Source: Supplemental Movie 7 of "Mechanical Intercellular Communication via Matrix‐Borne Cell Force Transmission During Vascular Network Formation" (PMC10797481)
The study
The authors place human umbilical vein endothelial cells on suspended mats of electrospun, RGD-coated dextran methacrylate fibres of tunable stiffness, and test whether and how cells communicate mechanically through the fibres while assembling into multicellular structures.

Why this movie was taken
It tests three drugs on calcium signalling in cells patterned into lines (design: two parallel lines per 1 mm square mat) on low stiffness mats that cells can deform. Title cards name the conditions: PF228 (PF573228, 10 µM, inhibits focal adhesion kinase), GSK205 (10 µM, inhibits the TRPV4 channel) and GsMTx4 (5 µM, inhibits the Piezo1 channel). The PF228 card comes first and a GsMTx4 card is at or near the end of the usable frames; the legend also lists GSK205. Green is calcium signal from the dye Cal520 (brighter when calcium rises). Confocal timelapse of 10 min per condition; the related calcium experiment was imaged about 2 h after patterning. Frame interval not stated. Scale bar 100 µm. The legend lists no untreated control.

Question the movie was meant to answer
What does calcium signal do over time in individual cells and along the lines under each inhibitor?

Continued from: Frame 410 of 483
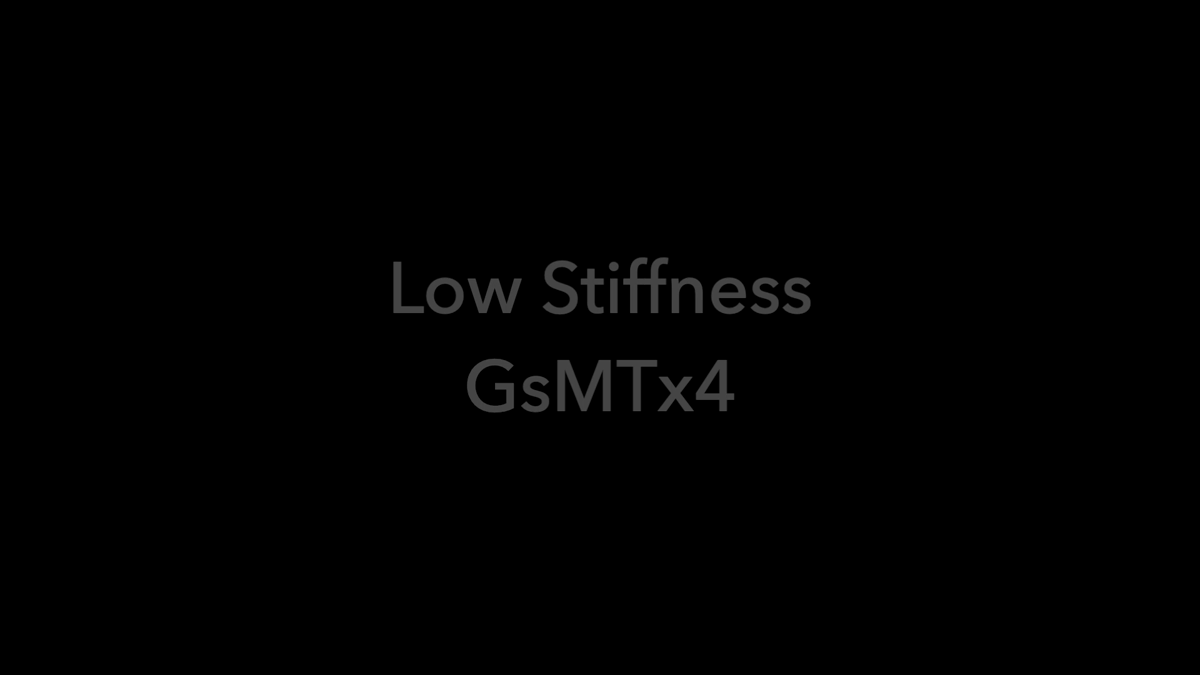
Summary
Human umbilical vein endothelial cells grip RGD-coated fibres through integrins and pull with actomyosin. Soft fibres yield, so one cell's tension could reach another and open stretch-sensitive calcium channels; this movie does not show fibres or forces. Cal520 reports the resulting cytosolic calcium, at about 8 s per frame.

Under FAK inhibition (0 to 590 s), no cell fired a transient. One spindle cell became lumpy by 40 s and shortened from about 75 to 31 µm, with no gain in total signal. Its spindle-shaped neighbour rose by about a third between 365 and 430 s and stayed raised.

With TRPV4 blocked (0 to 590 s), a compact cell cleared a rise by about 60 s, and a cell at the end of the line peaked near 40 s. An elongated cell rose almost fourfold from 290 to 335 s and recovered by about 400 s. A rounded cell stepped up between 205 and 270 s and stayed bright.

With GsMTx4 (0 to 590 s), a cell at one end dimmed over the first 100 s or so. A small cell at a cluster's edge flashed at 225 s and was back within about 20 s. A slender cell rose more than tenfold from about 215 to 290 s and mostly recovered by 400 s. A compact cell near the end brightened in steps, most clearly at 480 s.

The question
Whole-cell calcium events persist under GSK205 (frames 251 to 322) and GsMTx4 (frames 412 to 483), mostly in single cells; under PF228 (frames 90 to 161) there is only one modest, lasting step. No rise passes in order along a line under any drug. In the companion movie of untreated cells on low stiffness fibres, five of nine cells or groups fire transients, several repeatedly. Activity under PF228 is therefore lower than in that line, and under GSK205 perhaps lower. With one line per condition, suppression remains suggestive, not proven.

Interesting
1. The slender cell's large rise under GsMTx4 took more than a minute to build and left its shape recognisable. Piezo1 is probably not essential for such rises, if the peptide was blocking fully; store release or TRPV4 could supply them. I am confident of the rise, unsure of its source and of its exact size, since the cell began near the display's black level. Thapsigargin, removal of external calcium and a Piezo1 knockdown would test this.

2. Under PF228 one cell retracted with a bleb-like outline, mainly from the end away from its neighbour, and the neighbour's Cal520 signal rose late in that retraction. FAK loss may have weakened adhesions, but apoptosis, light damage or rounding for division could look similar, and the neighbour's rise may be unrelated. Both changes are clear; the link is not. Labelled paxillin, annexin V, fibre imaging and vehicle controls across many cells would separate these.

3. Under GSK205 the rounded cell stepped up without shrinking and stayed high without alarming its neighbours. Sustained calcium is more likely than a thicker body, with moderate confidence. A ratiometric indicator and a viability dye would distinguish clearance failure, stress and shape.

